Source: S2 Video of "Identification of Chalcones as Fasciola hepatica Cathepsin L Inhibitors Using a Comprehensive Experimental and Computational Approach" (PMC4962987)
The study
The authors test a library of synthetic flavonoids, including chalcones, against two cysteine proteases secreted by the fluke (cathepsin L3 of juveniles and cathepsin L1 of adults). One chalcone, C34, is then tested on living parasites.

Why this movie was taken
It belongs to the in vitro culture test of C34. Newly excysted juveniles (NEJ) were obtained by in vitro excystment of metacercariae and kept in groups of around 20 per well in modified Basch's medium at 37°C, 5% CO2. This group was cultured for 7 days with 50 μM C34; medium and compound were renewed twice a week. A companion movie shows control NEJ at day 10 (controls received 0.5% DMSO). Single panel, light microscope with an eyepiece camera; no fluorescent marker is described. Wells were recorded for about a minute each day to score motility (normally active, reduced or sporadic, immotile). No clock or scale bar is shown; the frame interval is not stated.

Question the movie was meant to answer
How do the juveniles look, and how much do they move, after 7 days with C34?

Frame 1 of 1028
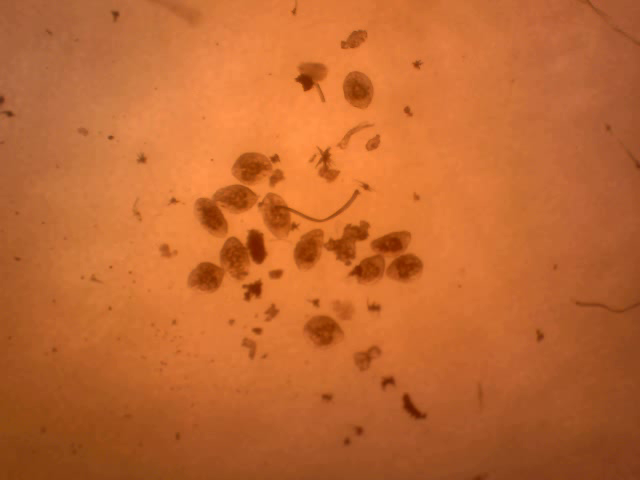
The animals here are newly excysted juveniles of *Fasciola hepatica*, about a dozen of them, lying loosely grouped on the floor of the well. Each is a small flatworm enclosed by a syncytial tegument, with circular, longitudinal and diagonal muscle beneath it, two suckers, and a blind, forked gut. From other work, healthy juveniles probe and creep by alternately stretching and shortening while the suckers grip. Gut cells store and release cathepsins, including cathepsin L3, which help the juvenile digest host protein and cross the intestinal wall.

The experiment asks whether seven days in 50 μM C34, a chalcone tested against these proteases, leaves that neuromuscular activity intact. Motility reports the health of the whole worm, so a loss would not by itself prove that cathepsin inhibition was the cause.

At this moment most juveniles are short, broad ovals with fairly smooth outlines, so their bodies have not grossly disintegrated. Their dense, mottled interior, paler toward the margin, probably combines gut and parenchyma; suckers are not clearly resolved. None is strongly elongated, which fits contracted or resting worms, but one still cannot separate these from paralysed or dead ones. One very dark, rough-edged oval may be a dead juvenile or debris, and the spiky clusters could be precipitated compound.

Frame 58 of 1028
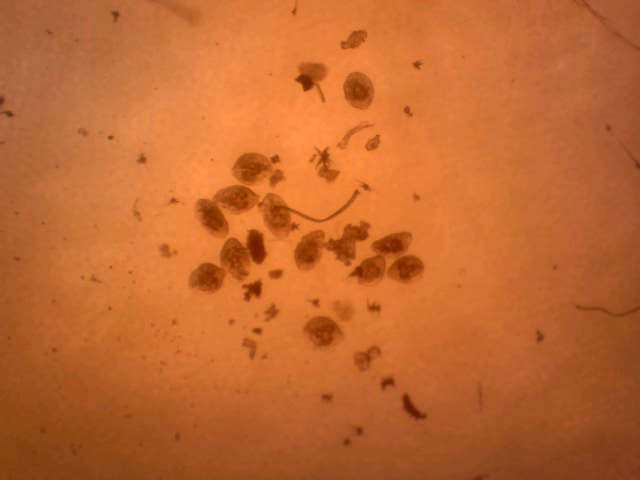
The juveniles show no detectable muscular activity over this interval. Each keeps the same oval outline, orientation and neighbours, and none extends its front end, narrows, bends or creeps. Nearly all of them slide together by no more than about four hundredths of a body length, in a similar direction and without any change of body shape, so this is not evidence of muscle work. A loose fibre far from the group moves several times further, which points to the medium as the mover.

If the 1028 frames span the roughly one-minute recording, only about three seconds have passed. Several actively probing juveniles would probably have changed length in that time, so the stillness of the whole group leans toward reduced or absent motility. Worms scored as sporadic could still pause this long, however, so immobility or death cannot yet be called. The unchanged, smooth body margins suggest that the tegument still holds the worms together, but say nothing about whether nerve and muscle beneath it still work.

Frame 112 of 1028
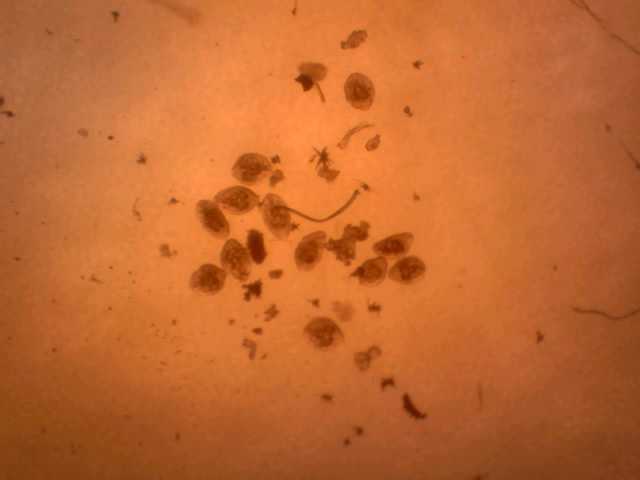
The juveniles still show no muscular activity: through this second stretch, none lengthens, shortens, bends or extends a front end, and each keeps its neighbours. If the recording lasts about a minute, the group has now been still for roughly six seconds. In the companion day-10 control movie some worms also rest as short ovals, but about half visibly change shape within about three seconds. A dozen worms are therefore unlikely to pause together by chance, so strongly reduced or absent motility becomes more probable, though a rare sporadic twitch later remains possible.

Most worms slide very slightly the same way without changing shape, whereas the dark, rough-edged oval and most debris beside them stay in place, so this is not a movement of the whole field. The distant loose fibre keeps shifting too, so slow movement of the medium acting on whatever lies loose is the likely cause. The worms are probably resting loosely rather than holding the well floor with their suckers. The bodies remain rounded and intact, which fits either paralysis in a contracted state or death without breakdown of the tegument; stillness alone cannot separate these.

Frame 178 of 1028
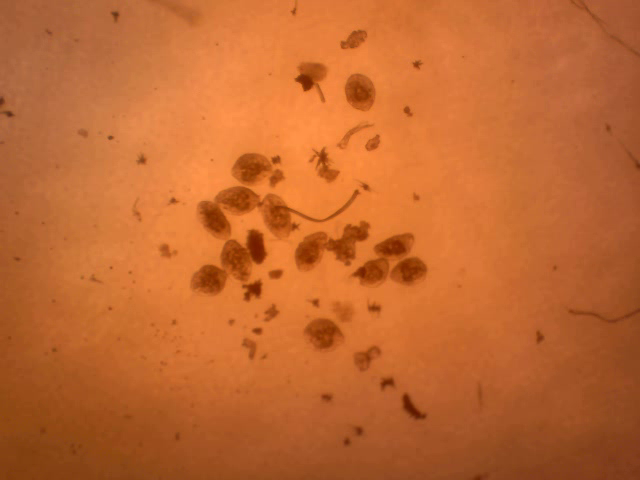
The juveniles remain without visible muscular activity: none stretches, shortens, bends or swings its front end, and each keeps its oval outline and its place among its neighbours. If the recording lasts about a minute, the group has now been still for roughly ten seconds. That makes normal activity very unlikely for these worms, although a rare sporadic contraction could still come later.

Most juveniles slide together by a few hundredths of a body length at most, without changing shape, while a loose fibre far from the group drifts further and sideways in the opposite sense. A spiky cluster beside the worms turns slightly and shifts the way the fibre does. Lifeless objects moving as much as or more than the worms, in different directions at different places, support slow circulation of the medium as the cause, rather than crawling. The body margins and mottled interiors also stay the same, so no tegument rupture or leakage of contents is under way on this timescale. Whether nerve and muscle are reversibly silenced or the worms are dead remains open.

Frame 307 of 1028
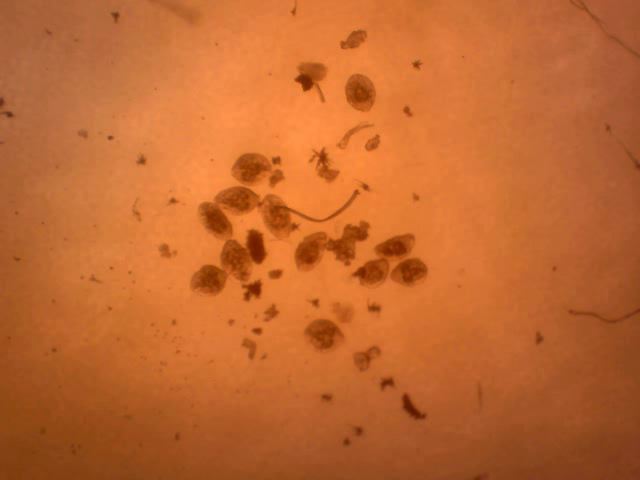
The juveniles stay motionless through this longer interval: none extends its front end, shortens, bends or rolls, and no brief twitch appears and relaxes in between. If the recording lasts about a minute, the group has now been still for some eighteen seconds, which makes immotile more likely than sporadic for most worms.

The slow slide that most of the group shared now dies away, and the loose fibre far from them comes to rest as well. Worms that stop when a lifeless fibre stops were probably being carried by the medium, which settles after the dish was disturbed or moved. One worm at the edge of the cluster keeps shifting by a few hundredths of its length without shape change, which also fits passive drift.

The long curved fibre lying across one juvenile acts as a crude movement sensor. A contraction of the body wall beneath it would probably tug or tilt it, yet its curve and contact point hold.

The tegument outlines and mottled interiors remain intact, so the loss of movement is not accompanied by visible disintegration. Small sucker or gut movements could escape this magnification, and paralysis still cannot be told from death.

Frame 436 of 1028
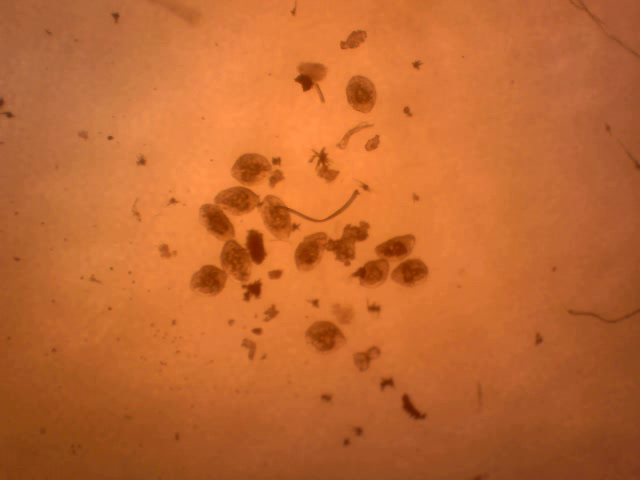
The juveniles still produce no visible body-wall contraction: none extends, shortens, bends or twitches and relaxes. If the recording lasts about a minute, the group has now been still for roughly 25 seconds, which further strengthens immotile over sporadic for most worms.

Three juveniles, the isolated one, one on the edge of the cluster and the one lying apart below it, slide by a few hundredths of a body length while their outlines and mottled interiors hold. They move in much the same direction, whichever way their long axes point. Crawling worms would probably move along their own axes and change length, so slow flow remains the better explanation. Their neighbours stay put, so these three are probably just less firmly settled on the floor, with no sign that their suckers are gripping.

The tegument still holds every body together. Paralysis and death remain indistinguishable without a stimulus, a viability stain or recovery after washing out C34.

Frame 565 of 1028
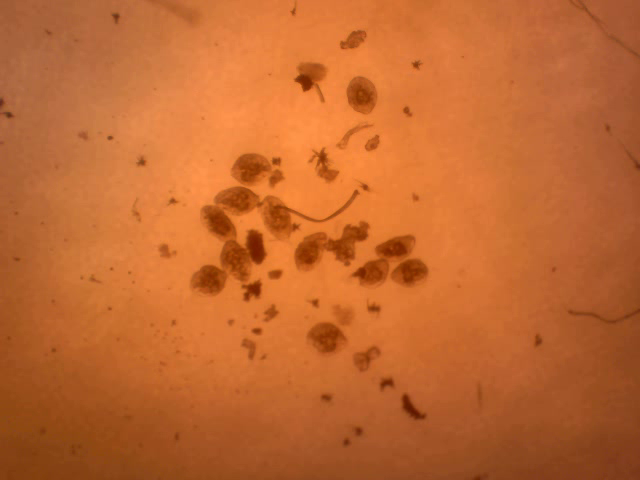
The juveniles still generate no visible body-wall contraction. None stretches, shortens or bends, and no twitch comes and goes in between. If the recording lasts about a minute, the stillness now spans some 33 seconds, past its midpoint. This makes immotile the likelier score for most worms, although it is a sample from one day and a rarer twitch could fall outside it.

The same three loosely settled juveniles, the isolated one, the one on the cluster's edge and the one lying below, keep sliding slightly in a shared direction. Their progress is gradual, without the stretch-and-pull steps that crawling would produce, so it continues to fit passive drift. Each also turns by a degree or two as it slides. The lower worm carries its pointed end and mottled interior round with it, and its length and width hold, as expected of an inert body being turned rather than one bending itself.

The tegument margins hold and no contents leak, so these worms remain structurally intact but functionally silent, whether paralysed or dead.

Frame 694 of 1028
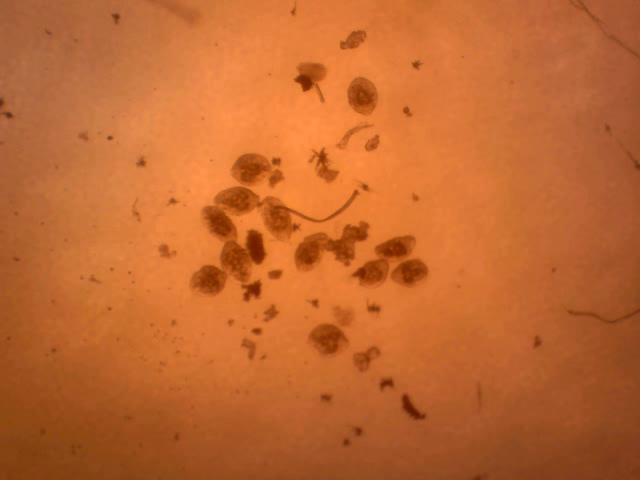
The juveniles remain without visible body-wall contraction. None lengthens, shortens or bends, and no twitch appears and relaxes along the way. If the recording lasts about a minute, the stillness now spans roughly 40 seconds, so a sporadic contraction would have to be rare to have been missed in every worm.

The worm lying below the cluster keeps sliding slowly by a few hundredths of its length, and the isolated worm moves somewhat less in a similar direction. The worm on the cluster's edge, which had been sliding faster, slows to about half its earlier pace as its leading end lies against a neighbour. It neither shortens nor turns away from that contact, as a responsive worm might, so it behaves like a loose body brought up against an obstacle. These steady slides without a shape cycle still fit passive drift.

Every tegument margin stays closed. The muscles are therefore silent in bodies that still look intact, which fits lasting paralysis or recent death without breakdown, and does not identify C34's molecular target.

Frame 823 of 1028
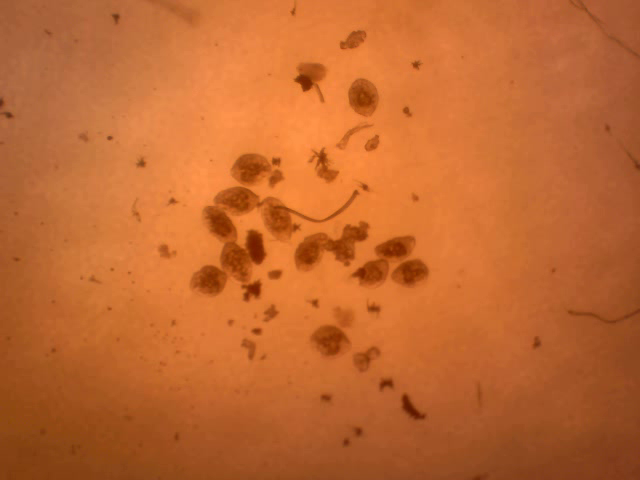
The juveniles again show no body-wall contraction: none lengthens, shortens, bends, or twitches and relaxes. If the recording lasts about a minute, the stillness now covers roughly 48 seconds, so immotile fits this sample better than sporadic for essentially every worm.

The worm below the cluster and the isolated worm continue their slow slide in the same direction, by a few hundredths of a body length. Each carries its outline and mottled interior along as one rigid unit, as expected of a body drifting passively. The interior pattern also does not visibly rearrange, so there is no sign of strong gut contractions pushing contents about, although weak ones could be missed at this magnification.

The tegument margins stay closed. Nothing new separates lasting paralysis from death, or links the silence to cathepsin inhibition rather than a more general toxicity of C34.

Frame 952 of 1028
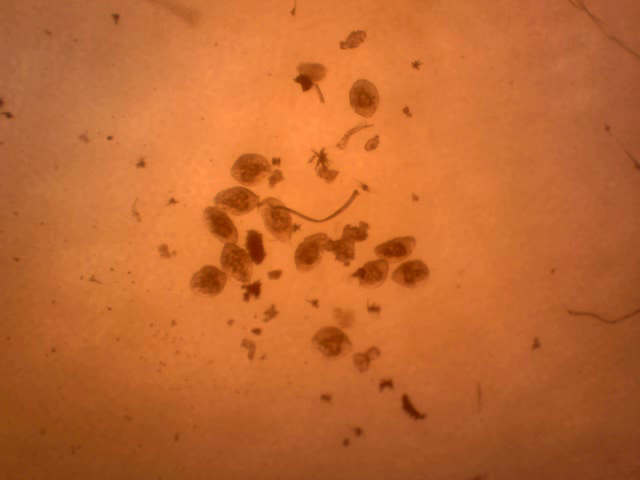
The juveniles stay silent almost to the end of the recording: no worm extends, shortens, bends or twitches and relaxes. If the movie lasts about a minute, some 56 seconds have now passed, so immotile is the score that best fits all twelve or so worms in view. Since around 20 were kept per well, others may lie outside the field and cannot be judged here.

The worm below the cluster and, more faintly, the isolated worm and the one on the cluster's edge still slide in their shared direction by a few hundredths of a body length or less, with rigid outlines. The edge worm also pivots by about three degrees against its neighbour. No new evidence of crawling or sucker grip appears.

The tegument margins remain closed, so neuromuscular output has apparently failed without gross loss of body integrity. The companion control juveniles still stretch, shorten and probe at day 10, so age in culture alone does not explain this silence. Whether the worms are paralysed or dead remains unresolved.

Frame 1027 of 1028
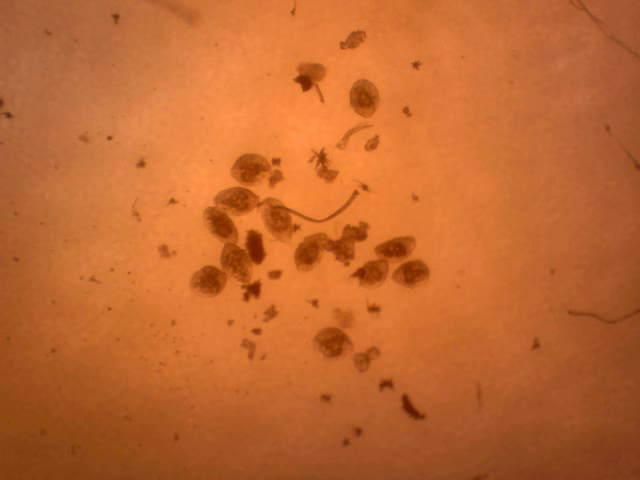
The juveniles finish the recording without a visible body-wall contraction: over these last few seconds none lengthens, shortens, bends or twitches. The worm below the cluster slides by another few hundredths of its length, its pointed corner and mottled interior carried along unchanged, so passive drift still explains the main displacement.

Across the whole movie, immotile best describes the roughly twelve worms in view, although a very brief twitch or weak sucker movement could have been missed. Constant body shapes show the lack of muscle output, while the closed, smooth margins show that the tegument still holds the bodies together.

That combination probably reflects failing nerve, muscle or energy supply, either as lasting paralysis or as death before breakdown. Whether cathepsin inhibition could do this is uncertain: in another study most cathepsin inhibitors tested at 100 μM for 24 h did not significantly reduce juvenile viability, though one did [PMC8698070]. General chalcone toxicity would look the same here. The movie therefore shows lost motility, not its molecular cause.

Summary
Newly excysted *Fasciola* juveniles normally probe and creep by alternating contractions of circular and longitudinal muscle beneath a syncytial tegument, while their suckers grip. Their gut releases cathepsin L3, one of the proteases against which chalcones were tested. After seven days in 50 μM C34, the roughly twelve juveniles in view show no such muscle work from frame 1 to 1027. None visibly stretches, shortens, bends or twitches at any sampled point. In the companion control movie at day 10, nearly all of about 19 juveniles change shape at some point.

Most treated juveniles slide together by up to about a tenth of a body length in the first 178 frames, then largely stay put as a distant loose fibre also comes to rest. The isolated juvenile, one at the cluster edge and the one below the cluster keep sliding in a shared direction, each ending roughly a quarter to two fifths of a body length from its start and turned by about 10 degrees. They keep their length and width, so passive drift is likely. The tegument outlines stay closed and the mottled interiors do not rearrange, so motility is absent without visible disintegration.

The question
After seven days with C34, the juveniles are short, rounded ovals with mostly smooth margins and dense, mottled interiors. They look immotile. Frames 1, 178, 436, 823 and 1027 show this: body shapes persist while a few worms change position.

The movie answers the question clearly for gross appearance and body movement of the worms in view. The active controls, three days older, make ageing in culture an unlikely cause and support an effect of the treatment, although this is one movie of each. Brief twitches or sucker movements could be missed, some of the roughly 20 worms may lie outside the field, and paralysis cannot be told from death. Cathepsin inhibition is not shown as the cause. In other work most cathepsin inhibitors did not significantly reduce juvenile viability over 24 h [PMC8698070]. One gene-silencing study saw no change in juvenile behaviour and contrasts this with an earlier report of paralysis after cathepsin silencing [PMC4177864].

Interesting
First, the motionless juveniles are all short and rounded. Control juveniles take the same oval shape between stretches, so the abnormal feature is that no treated worm leaves it. If both movies share one magnification, treated bodies cover about a fifth less area than controls, which gives no support to swelling; lack of growth, shrinkage or sustained contraction would fit. Confidence in the shape is high, in any cause low. Body length and area followed daily, with a viability stain and washout, would help separate these.

Second, three juveniles slide while most nearby debris, including the dark oval, barely moves. Some lifeless specks, among them a faint one beside the lower worm, drift by comparable distances, and specks on opposite sides of the well drift slightly toward each other. Lost sucker grip, with flow or a sloping floor moving loose bodies, is therefore probable, and weak muscle activity unlikely. Gentle controlled flow, dead worms and tracer beads would test this.

Third, pale margins surround the dense interiors. Control juveniles also have pale zones, so these are probably largely normal thin body edge rather than a sign of oedema. Treated outlines look softer than control outlines, but focus could explain that, and confidence is low. Electron microscopy of tegument, muscle and gut, alongside cathepsin activity probes, could show which tissue fails first.

